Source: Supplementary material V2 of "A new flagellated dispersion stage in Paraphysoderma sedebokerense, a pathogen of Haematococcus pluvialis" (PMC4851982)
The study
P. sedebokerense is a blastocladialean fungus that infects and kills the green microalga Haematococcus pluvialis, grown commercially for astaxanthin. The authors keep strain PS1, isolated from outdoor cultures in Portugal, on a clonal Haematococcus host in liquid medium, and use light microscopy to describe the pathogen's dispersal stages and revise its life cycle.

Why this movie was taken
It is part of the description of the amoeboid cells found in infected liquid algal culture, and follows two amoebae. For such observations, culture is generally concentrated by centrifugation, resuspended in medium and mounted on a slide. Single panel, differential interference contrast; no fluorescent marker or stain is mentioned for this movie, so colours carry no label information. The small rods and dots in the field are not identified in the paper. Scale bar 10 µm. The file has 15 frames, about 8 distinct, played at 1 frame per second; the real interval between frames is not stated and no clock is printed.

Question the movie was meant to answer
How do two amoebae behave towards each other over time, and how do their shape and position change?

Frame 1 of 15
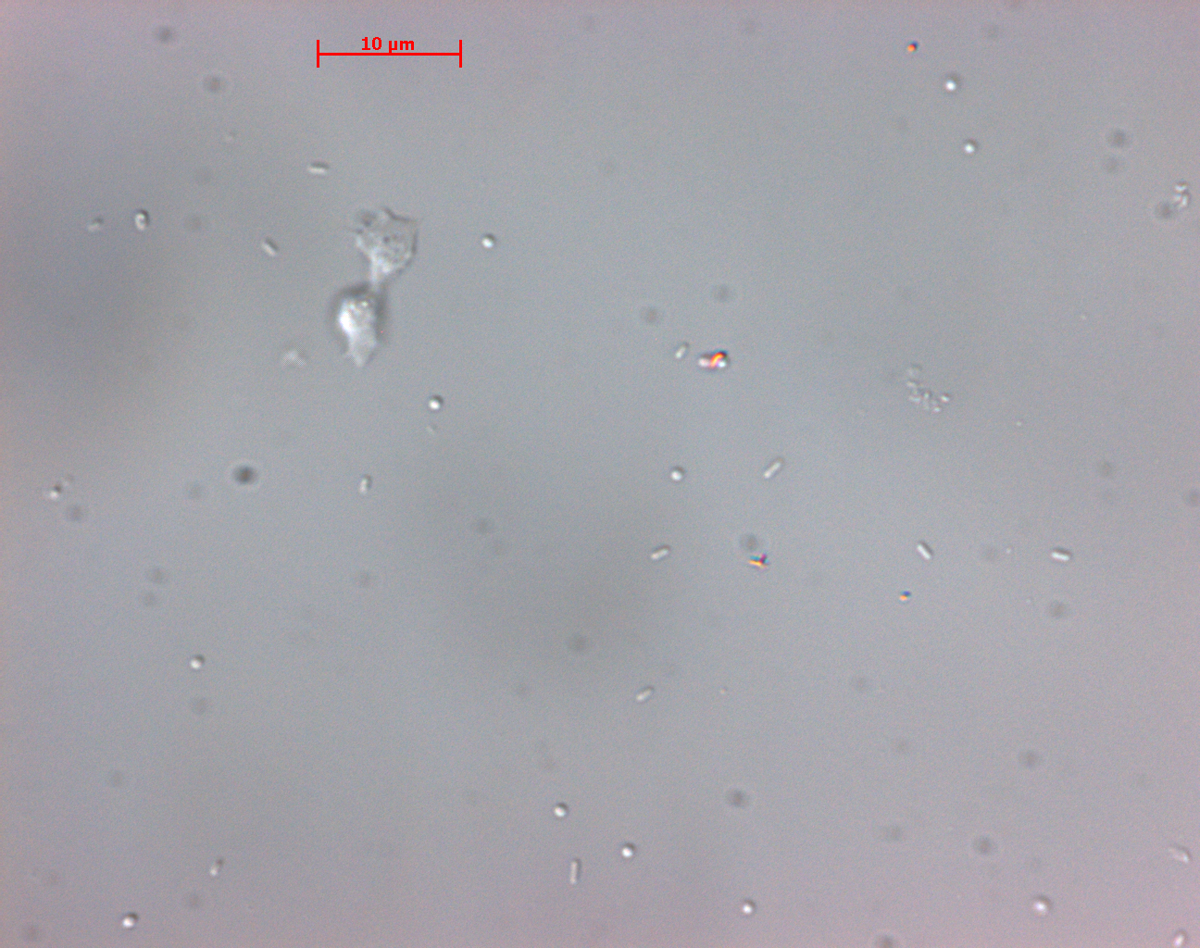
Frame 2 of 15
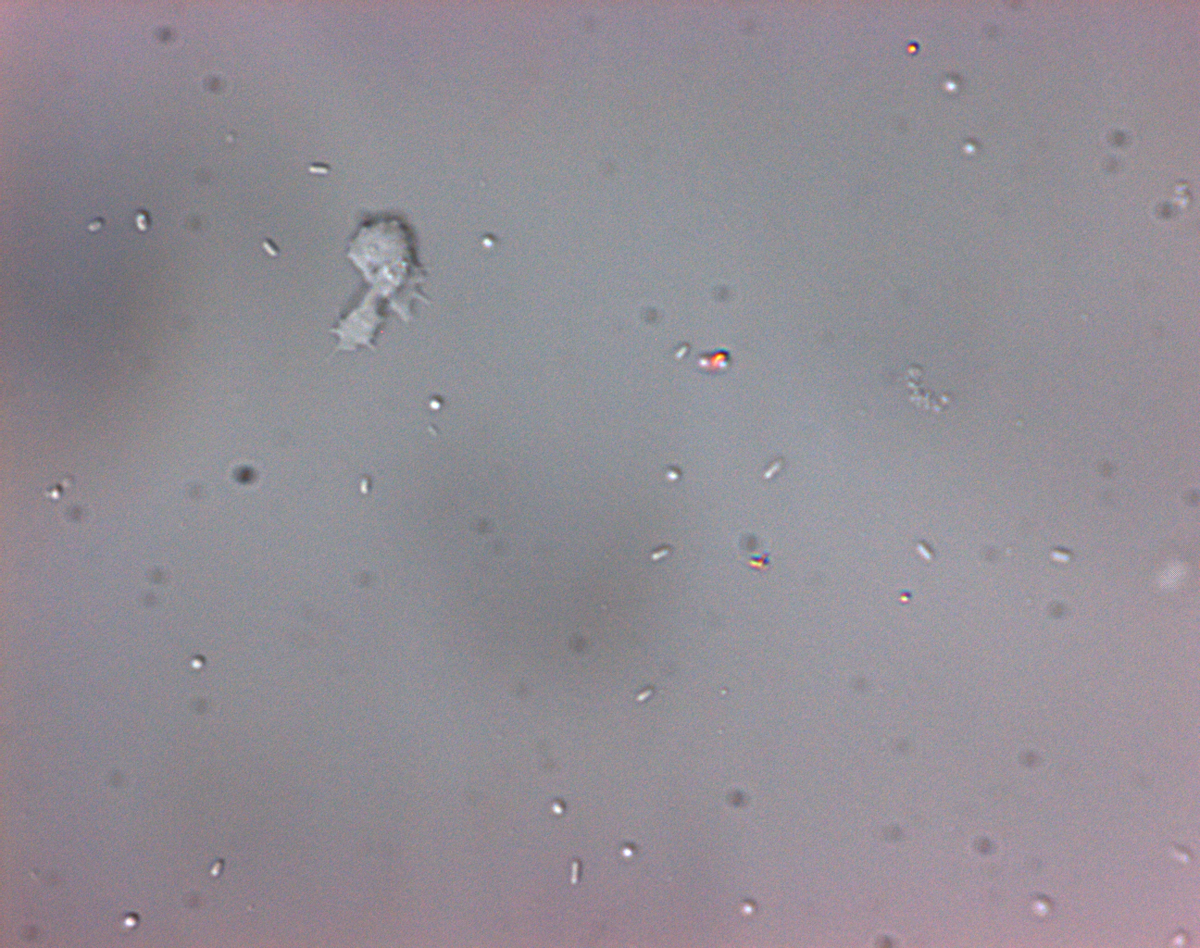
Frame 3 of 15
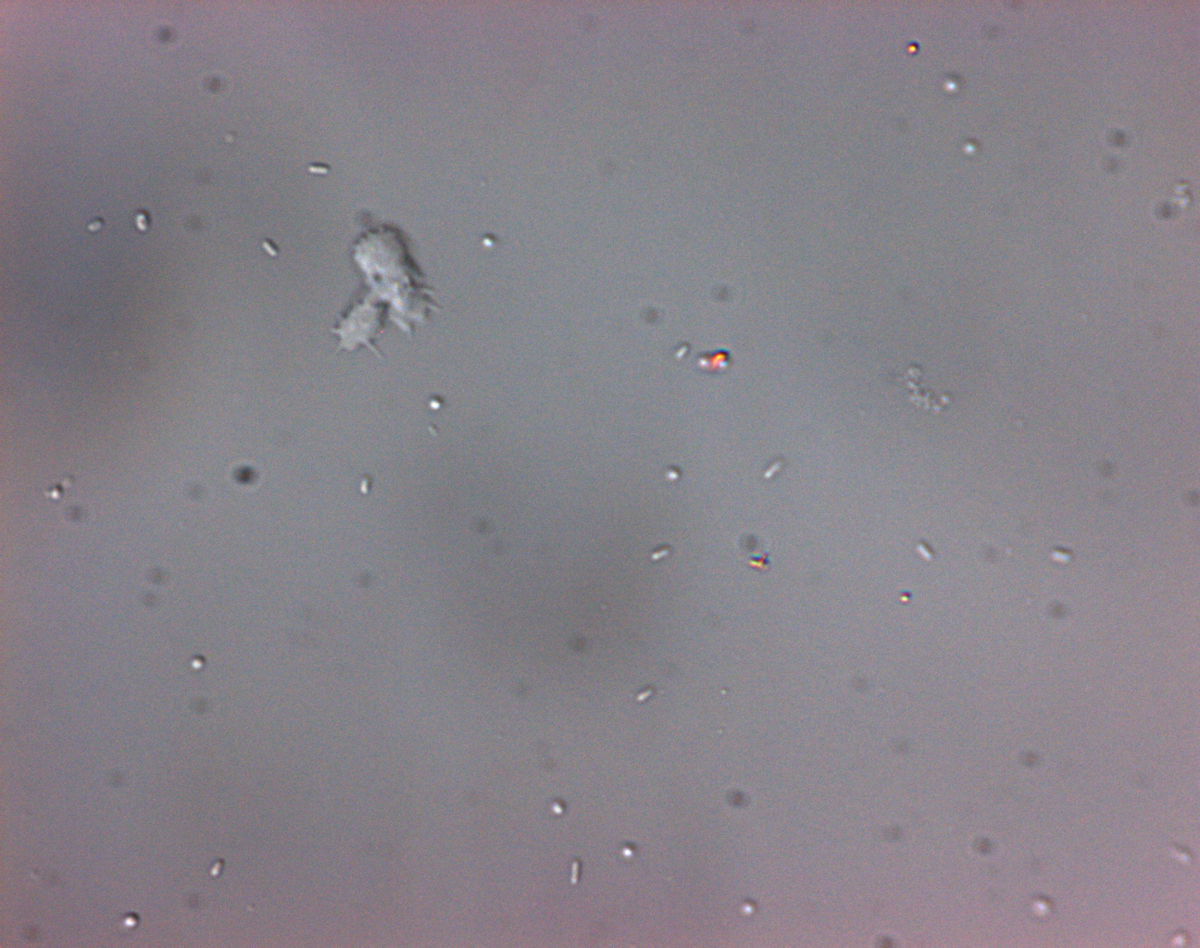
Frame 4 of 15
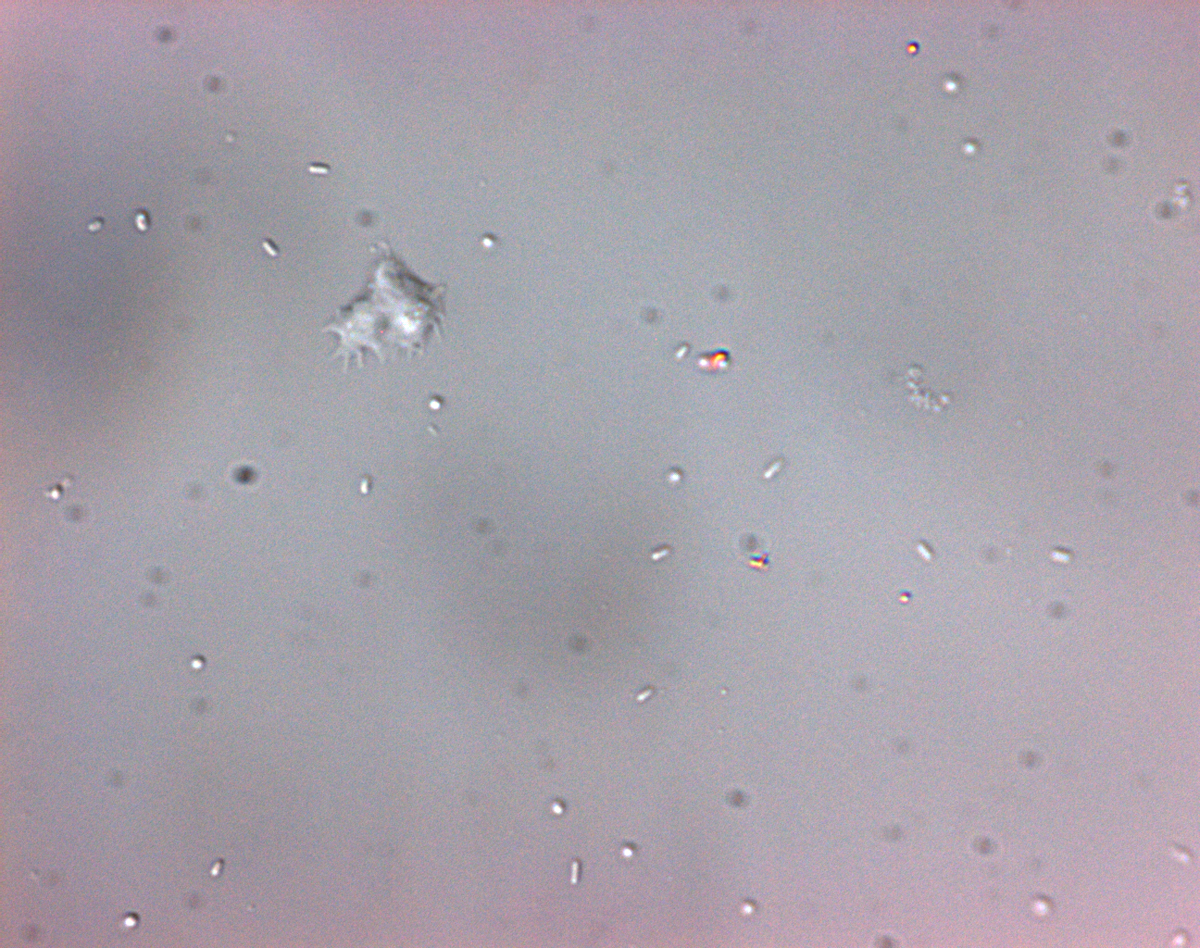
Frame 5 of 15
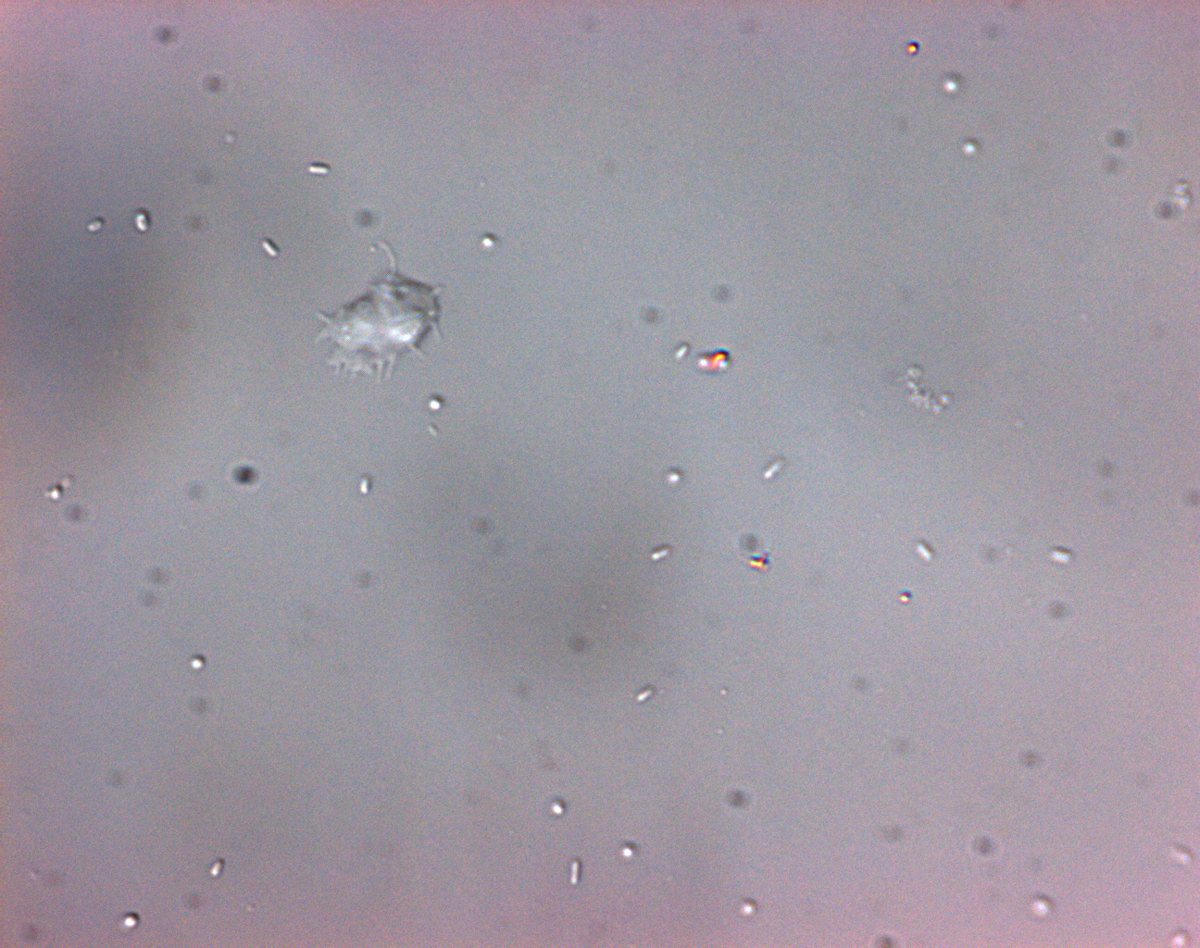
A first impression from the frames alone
Two necked amoeboid bodies draw into one outline and stay merged, consistent with amoeba fusion. Seen: two bodies joined by a narrow neck (frame 1) become two splayed lobes (frames 2-3), then one broad mass (frame 4). No cleft has reopened by frame 9. Established: a two-lobed, necked shape also occurs in single crawling amoebae and in incomplete division. Inference: fusion is the likeliest reading and would matter for the life cycle (plasmogamy, mating or plasmodium formation). The approach was not recorded, and no membrane or nucleus is resolved.

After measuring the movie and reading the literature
Two fungal amoebae merge, as authors reported
In one filmed event, two amoeba-like lobes of an algae-killing fungus, already joined by a neck, draw into one crawling body; the paper itself publishes this as fusion of two amoebae, but no test shows that their membranes joined.

Whether membranes joined cannot be tested here: the film carries no membrane, nuclear or content marker, and the approach was not recorded. What can be seen, in 1 of 1 event, is a change of shape that lasts.

In frame 1 two lobes of similar size, about 22 and 19 µm² including the DIC halo, are joined by a neck of about 2 µm. Frames 2-3 show two splayed lobes with a cleft. In frame 4 they share one outline, with a dark trough between them that has gone by frame 5. Total area hardly changes over frames 1-4, 44.3-47.5 µm², and debris stays fixed. All 15 frames are distinct, and the body stays single in 12 of 12 frames from 4 to 15.

Several measurements weaken the step from one outline to two fused cells. Conserved area is also what one cell would give. Counting lobes by distance transform does not separate the cases: two peaks return in frame 5, and a single zoospore-amoeba in V1 gives two in 8 of 28 frames. Arms and a 1.2 µm notch reappear in frames 12-13. Dark lines cross the right side of the body in frames 9-12 and could be ridges, vacuoles or a boundary. Area falls by about 15% at the end. Size is inconclusive: the V1 small amoeba is far smaller, but the V1 zoospore-amoeba reaches 23-36 µm² with its halo.

I put fusion at 0.6, one stretched or incompletely divided cell at 0.25, and contact without fusion at 0.13. Fusion leads because the frame 1 lobes are near equal, the merger lasts, and the authors, who had the live culture, contrasted it with pairs that parted. It does not repeat in 0 of 2 other movies. The V3 pair nears and parts, but is out of focus.

The source paper already makes the claim: 'in one instance' fusion was observed, cited to Fig. 3e-i and V2, and Fig. 3e-i shows this same cell. Fertilisation is only its hypothesis, drawn dotted in Fig. 1f. Later work on the species repeats the suggestion, and the passages I searched add no evidence. Cochliopodium, an unrelated amoeba, has fusion backed by nuclear data.

So the observation stands, the fusion reading is likely but unproven for this one pair, and nothing about the event is new. The useful remainder is a caution: a necked outline does not by itself count cells.

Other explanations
1. One stretched amoeba or an incomplete division that pulled itself together: about 0.25. For: joined in frame 1; constant total area; area split moves from about 1:1 to about 1:2.3 in one step (thickness or focus change could do this); single cells look two-lobed (8 of 28 V1 zoospore-amoeba frames, 1 of 28 V1 small-amoeba frames, 3 of 14 sampled V3 frames of the upper amoeba); arms reappear in frames 12-14. One dark vacuole-like spot, not two, can be followed in about frames 5-9, but it is not identified. Against: near-equal full lobes in frame 1, the authors' account, no division in 15 frames. The V3 lower-amoeba masks broke up and are not used.
2. Two cells pressed together or overlapping without membrane fusion: about 0.13. For: the authors report pairs parting after 1-2 min; internal dark lines in frames 9-12. The V3 pair nears to 16 px and parts to 34.8 px, then nears again to 23.9 px. Against: the frame-4 trough is lost by frame 5 and the body moves as one for 12 frames. DIC cannot exclude a membrane, and frame interval is unknown, so it may not have outlasted 1-2 min.
3. Splice, drift or focus artefact: about 0.02. Debris is fixed. Focus or lighting does change at frames 1-2.

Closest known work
Nearest: PMC4851982 (opened), the source, same cell and same claim, n = 1. Left as new: nothing about the event; only my outline measurements, the six later frames and the caution about single-cell shapes. It cites Hoffman 2008 (possible conjugation on agar), Lingappa 1959 and Sparrow 1975 (Physoderma gamete fusion); I did not open those.
PMC6446968 (opened, matched passages): later work on the same species repeats the fused-amoeba suggestion, with no new fusion evidence in those passages.
PMC10537327 (opened, matched passage): resting cysts and haploid-diploid alternation, no amoeba fusion in that passage.
PMC7912770 (opened): no match for fusion, sexual, ploidy or gamete terms.
PMC7641356 (opened, matched passages): Cochliopodium amoebae fuse into plasmodia with nuclear fusion; similar merging, unrelated group, with cytology and expression data lacking here.

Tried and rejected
Peak count as a test of two cells: rejected, two peaks recur in V2 frame 5 and in single cells. My earlier reading that frames 1-3 had two lobe peaks and later frames one: withdrawn. Earlier statement that no internal dark boundary is visible in frames 5-11: withdrawn, lines appear in 9-12. Neck doubling in frames 2-3: withdrawn as a measurement, since the spiny lobe is included. Duplicate frames and drift: rejected. Cell size as proof: inconclusive. V3 pair as contact control: partial, out of focus. V3 lower-amoeba segmentation: failed, not used. Area shift between lobes as proof of flow: not proof.

